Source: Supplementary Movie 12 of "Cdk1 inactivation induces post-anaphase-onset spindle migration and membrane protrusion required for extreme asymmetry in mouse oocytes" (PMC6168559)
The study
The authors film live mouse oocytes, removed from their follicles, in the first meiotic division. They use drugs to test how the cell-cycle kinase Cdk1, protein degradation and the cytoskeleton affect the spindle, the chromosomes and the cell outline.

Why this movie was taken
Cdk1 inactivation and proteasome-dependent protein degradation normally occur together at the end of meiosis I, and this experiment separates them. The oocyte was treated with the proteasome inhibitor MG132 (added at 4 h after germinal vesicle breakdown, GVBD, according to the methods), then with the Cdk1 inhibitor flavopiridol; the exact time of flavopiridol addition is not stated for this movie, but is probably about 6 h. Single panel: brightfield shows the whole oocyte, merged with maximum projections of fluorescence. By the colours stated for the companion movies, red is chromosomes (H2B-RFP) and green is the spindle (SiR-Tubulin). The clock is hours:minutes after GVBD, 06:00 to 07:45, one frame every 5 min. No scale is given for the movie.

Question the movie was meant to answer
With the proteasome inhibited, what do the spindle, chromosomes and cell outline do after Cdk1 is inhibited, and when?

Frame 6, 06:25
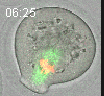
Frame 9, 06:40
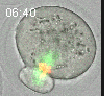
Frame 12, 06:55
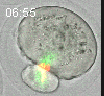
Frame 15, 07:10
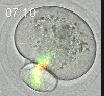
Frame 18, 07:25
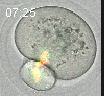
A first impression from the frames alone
Chromatin leaves the neck in two steps: into the lobe first, into the oocyte about 25 min later. Seen: an arm points into the lobe by 06:40 and lengthens, whereas an inward arm first appears at 07:05 and becomes a column by 07:25 as the bar at the neck shrinks. Known: homologues normally part nearly synchronously. Inference: constriction may extrude linked bivalents one way and then the other, or Cdk1 loss may permit slow, partial separase activity despite securin. The delay separates this from ordinary anaphase but does not choose between these causes.

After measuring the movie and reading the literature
Trapped chromosomes stretch outward first, then inward
In one mouse egg forced to divide while its chromosome pairs probably could not come apart, the trapped chromosome mass stretched into the budding lobe about 20-25 minutes before it stretched back into the egg; one of three comparable eggs showed a shorter lag the same way and two showed none, and the cause of the order is unknown.

The tests that would settle the cause, namely kinetochore tracking, a separase sensor, and blocking the furrow or the microtubules, cannot be run on these movies. One test I could run, whether the starting position of the chromosomes sets the order, came out against it.

The oocyte had its proteasome blocked and was then forced out of M phase by inhibiting Cdk1. The first reader saw chromatin extend into the lobe and, about 25 minutes later, into the oocyte. In this one cell that is there. Measured from the spindle midpoint, which removes migration, the lobe-side edge begins to extend at 06:40-06:45, whereas the oocyte-side edge is flat through 06:55 and clears the same criterion at 07:05. Three red thresholds agree on 20-25 minutes; the highest gives 5, probably because red is clipped over the bright lobe. Drift and gross tilting do not explain it.

The description needs trimming. Much of the early lobe arm is the entire mass passing through the neck. Chromatin does not leave the neck: a red body stays and a strand joins the parts at the end. The two phases overlap.

Of three other entrapment movies, one, with APCIN, shows a 5-15 minute lag of the same sign; one shows none; in the third both sides lengthen together. So 2 of 4 entrapped cells show it. Both had degradation blocked before Cdk1 inhibition at 6 h and the other two had early flavopiridol alone, but one cell per drug cannot make that a rule. True anaphase moves both sides in one 5-minute step, so the method detects synchrony.

The slow extension is best read as still-linked chromosomes stretched along a shrinking spindle while the furrow holds them. That is inference: securin-GFP does not fall in MG132, and securin alone can suppress separase in mouse meiosis I, so partial separase activity is less likely but untested in this cell. What sets the order is unknown. The mass was near the spindle centre here, and in the APCIN cell it was displaced inward yet extended outward first; its position at the neck does not predict the order either.

The paper reports the entrapment and blames stable securin. Its panels of this oocyte stop at 07:10, before the inner column is complete, and the passages I read do not mention order. I found no report of it in title and abstract searches. What is left as new is a measured lag in one cell: a real but minor detail of a reported phenotype.

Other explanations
For the order: (1) Outer half-spindle acts first when degradation is blocked at 6 h (~15%): 2 of 2 with that scheme, 0 of 2 without; drug timing and cell differ, n=1 per drug. (2) Furrow squeezing one way then the other (~15%): inward extension follows tightening at the neck in the main movie and the neck bar shrinks as arms grow; against: arms follow the spindle halves, and Movie 10 enters a similar neck with no lag. Not testable without myosin inhibition. (3) Projection, focus or clipping makes the lag (~10%): lag stable at three thresholds but 5 min at the highest; clipping should hide the lobe arm rather than create it; a hidden inner arm behind the bar cannot be ruled out in a projection. For the extension itself: slow partial separase activity (~15%): gradual opening fits; the lasting strand, undegraded securin and the finding that securin alone suffices to suppress separase in meiosis I (PMC12017502) argue against. Incomplete MG132 action in this cell is untested.

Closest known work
Nearest is the source, PMC6168559 (passages, figures and supplement opened): same cell and same entrapment; left as new is only the measured order and lag in this one cell. PMC12017502 (passages): separase sensor in mouse meiosis I, securin or cyclin B1-CDK1 each sufficient; different experiment, no entrapment dynamics seen. PMC8280194 (passages): excess securin, oocytes often fail to divide; no staged movement seen. PMC3969274 (passages): Cdk1 inhibition triggers Cdc20-dependent securin loss in nocodazole; explains why a degradation block matters. PMC7341875 (passages): furrowing at mid-spindle in normal division. PMC2938479 (not opened, abstract): yeast chromosomes stretched by residual cohesion. Nothing found on lobe-first order; searches match titles and abstracts only.

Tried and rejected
Starting position of the chromosomes decides the side: my earlier reading, rejected by a check (Movie 11 goes against it). Neck position at onset: not predictive. Red intensity as chromatin share: rejected, clipped over the bright lobe. Neck-referenced extents alone: mix migration with stretch. Drift: rejected; gross tilt not supported. The claim that the lag separates this from ordinary anaphase: true against Movie 9, but entrapped Movies 10 and 19 have no lag, so slow stretch and a lasting strand discriminate better.

